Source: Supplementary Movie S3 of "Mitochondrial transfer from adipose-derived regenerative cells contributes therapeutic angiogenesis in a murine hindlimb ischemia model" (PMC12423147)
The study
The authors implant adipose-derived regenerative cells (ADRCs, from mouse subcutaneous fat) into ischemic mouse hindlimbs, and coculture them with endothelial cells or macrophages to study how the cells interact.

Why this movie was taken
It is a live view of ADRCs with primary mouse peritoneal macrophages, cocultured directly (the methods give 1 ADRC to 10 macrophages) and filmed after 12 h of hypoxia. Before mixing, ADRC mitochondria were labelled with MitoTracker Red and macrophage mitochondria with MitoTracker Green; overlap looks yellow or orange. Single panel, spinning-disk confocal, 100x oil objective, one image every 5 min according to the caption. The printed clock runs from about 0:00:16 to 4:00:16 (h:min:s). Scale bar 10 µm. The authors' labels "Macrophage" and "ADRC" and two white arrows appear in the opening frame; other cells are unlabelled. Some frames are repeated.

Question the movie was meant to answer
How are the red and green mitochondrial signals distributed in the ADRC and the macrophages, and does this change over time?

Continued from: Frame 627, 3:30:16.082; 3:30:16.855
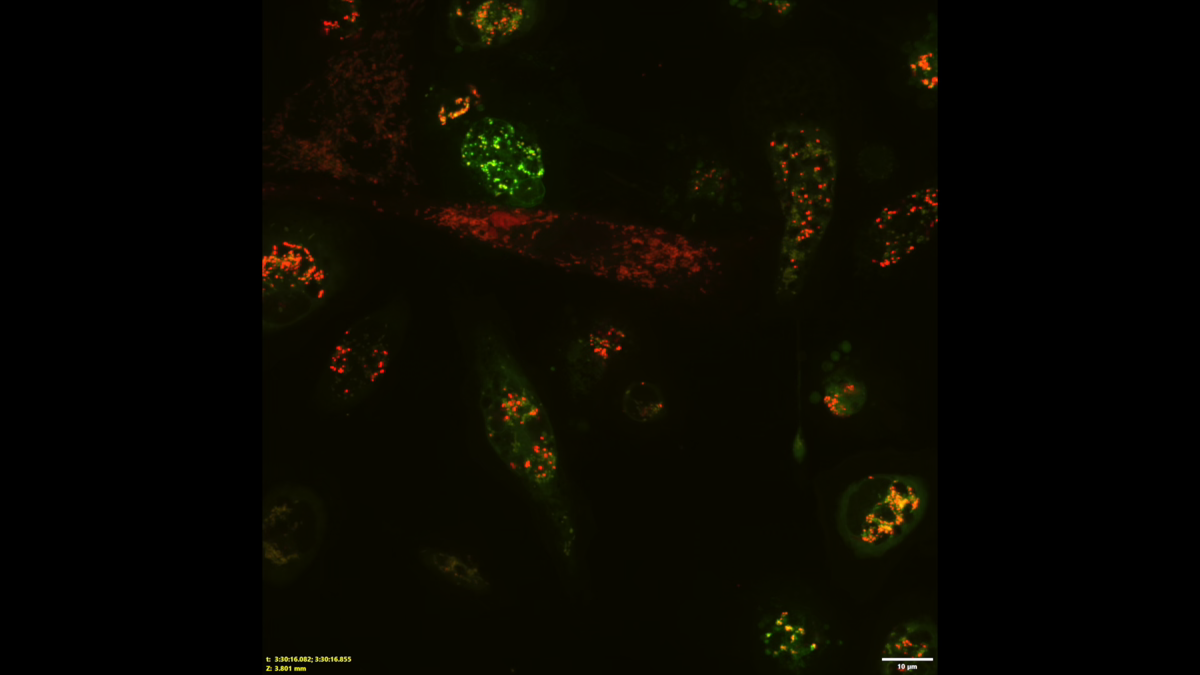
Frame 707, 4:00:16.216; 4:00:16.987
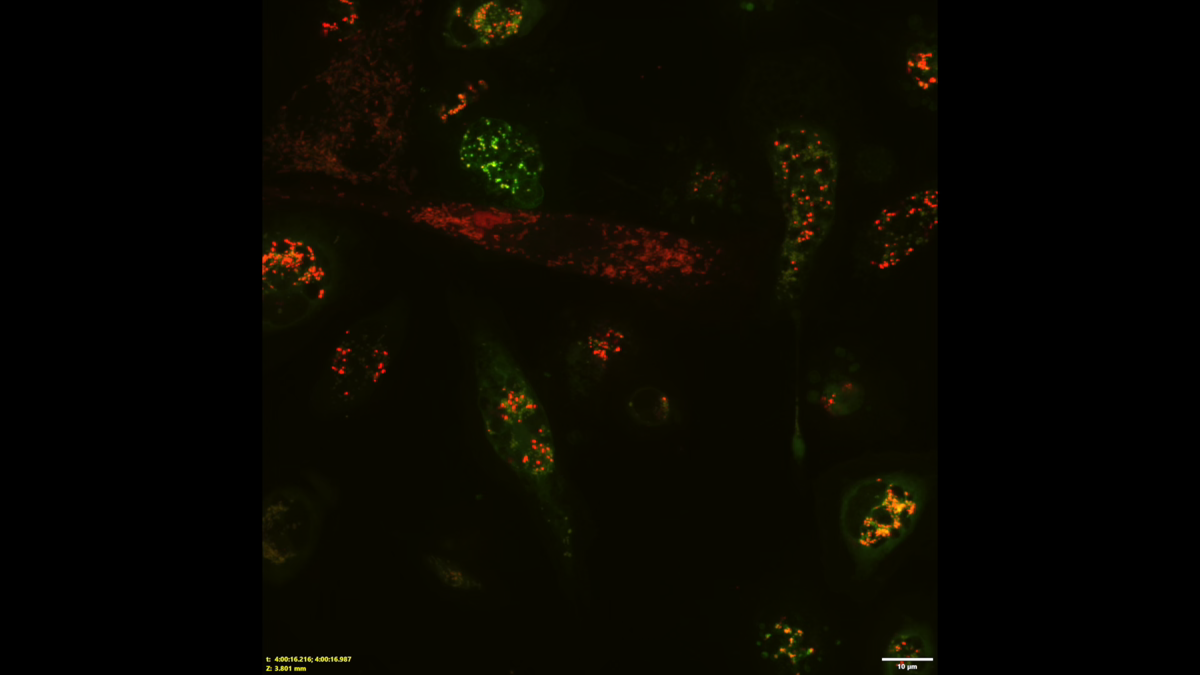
The surviving cells still move organelles and membrane within themselves, but none visibly passes label to another by the end. The main ADRC's dense mitochondrial cluster resumes its slide, moving nearly 3 µm along the cell, away from its far-end network, mainly after 3:35, while that end stays put. This probably reflects motor transport or a local shape change. The double-labelled macrophage near the elongated one's distal swelling keeps the thin skirt it already had and pushes out a short pointed process by 3:50, yet its mixed-label organelles stay central.

The vesicle-ringed remnant loses most MitoTracker Red by 4:00, and the round cell's crescent returns, then fades; focal movement explains both, although the remnant may also be losing dye. The strongly MitoTracker Green-labelled macrophage dims in both labels, MitoTracker Green slightly faster, so its more mixed-looking puncta point to fading rather than uptake.

Both ADRCs keep thread-like networks without evident MitoTracker Green, while many macrophages carry both labels. That contrast was present from the start for the main ADRC, whereas the upper-left ADRC network lost an initial MitoTracker Green-channel signal. The movie therefore fits earlier ADRC-to-macrophage transfer but cannot exclude dye leakage.

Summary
ADRCs are stromal cells with mobile, thread-like mitochondrial networks, and macrophages are phagocytes that can take in and degrade material from their neighbours. At 0:00 most presumed macrophages already hold both labels, while the main ADRC carries mainly MitoTracker Red and touches several macrophages. Its free end then draws in, separating from the elongated macrophage by 0:35 and, after an abrupt narrowing at 0:40–0:45, from the one labelled at the start. Macrophages then break down one after another. Two bleb by 1:10–1:15, including the one the authors later mark beside the upper-left ADRC. The labelled macrophage shrinks into beaded arms by 1:20 and loses most diffuse signal by 2:55. The macrophage below the ADRC rounds by 1:55, as a second strongly MitoTracker Green-labelled one shrinks and blebs, and a MitoTracker Red-rich one without visible ADRC contact collapses between 2:05 and 2:30. The sequence resembles apoptosis followed by secondary necrosis, though no death marker confirms it. A small round MitoTracker Red-labelled cell loses that label abruptly at 3:15–3:20. Both ADRC networks persist to 4:00. Surviving macrophages keep rearranging organelles, but no ADRC organelle is seen entering one.

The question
The distribution is clear, but how it arose is not, so the movie answers partly. Throughout, the main ADRC's mitochondria form MitoTracker Red threads without evident MitoTracker Green, while many macrophages contain MitoTracker Red-rich and double-labelled puncta. The upper-left ADRC network is an exception at first: relative to MitoTracker Red, its threads carry about twice the MitoTracker Green-channel signal of the main ADRC at 0:00, and this falls to a similar low share by about 1:00. The pattern fits ADRC-to-macrophage transfer before filming, but dye leakage or engulfed debris would also fit. Over time, puncta cluster, spread or disappear as macrophages reshape and die, and both labels dim across the field. Several macrophages come to look richer in one label, but the ones measured show no sustained rise in MitoTracker Red, so unequal fading and focus explain the shifts better than new transfer. The arrowed contacts (0:00–0:30; 1:40–2:00) show proximity, not crossing, and the second involves a macrophage already blebbing.

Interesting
First, macrophages break down from 1:10 while both ADRCs keep their networks. Macrophages may be more sensitive to hypoxia or light; I am fairly sure of the difference, not its cause. The round cell that collapses at 3:20 could be an ADRC, which would weaken the contrast. Annexin V and propidium iodide imaging, with normoxic, unilluminated and macrophage-only controls, would test it.

Second, MitoTracker Red content does not follow visible contact. The strongly MitoTracker Green-labelled macrophage stays against the ADRC without evident gain, whereas distant macrophages are rich in it. Uptake capacity may differ, or dye may spread: in other cultures MitoTracker moves between cells without mitochondria [PMC10917768], even through conditioned medium [PMC13030966]. Bright MitoTracker Green could also mask small gains. Genetically tagged ADRC mitochondria, conditioned-medium controls and mitochondrial DNA genotyping would separate these.

Third, the upper-left ADRC's early MitoTracker Green-channel signal lies in its mitochondrial threads and fades within the first hour. Dye that leaked from macrophages and then bleached would explain it, as would return transfer before filming or autofluorescence. I am fairly sure of the signal and unsure of its source. Single-label and unstained ADRC controls would help. A related caution is the spindle-shaped macrophage, which looks increasingly rich in diffuse MitoTracker Green. That signal actually falls by roughly half, and only appears to grow because diffuse MitoTracker Red falls by about four-fifths.

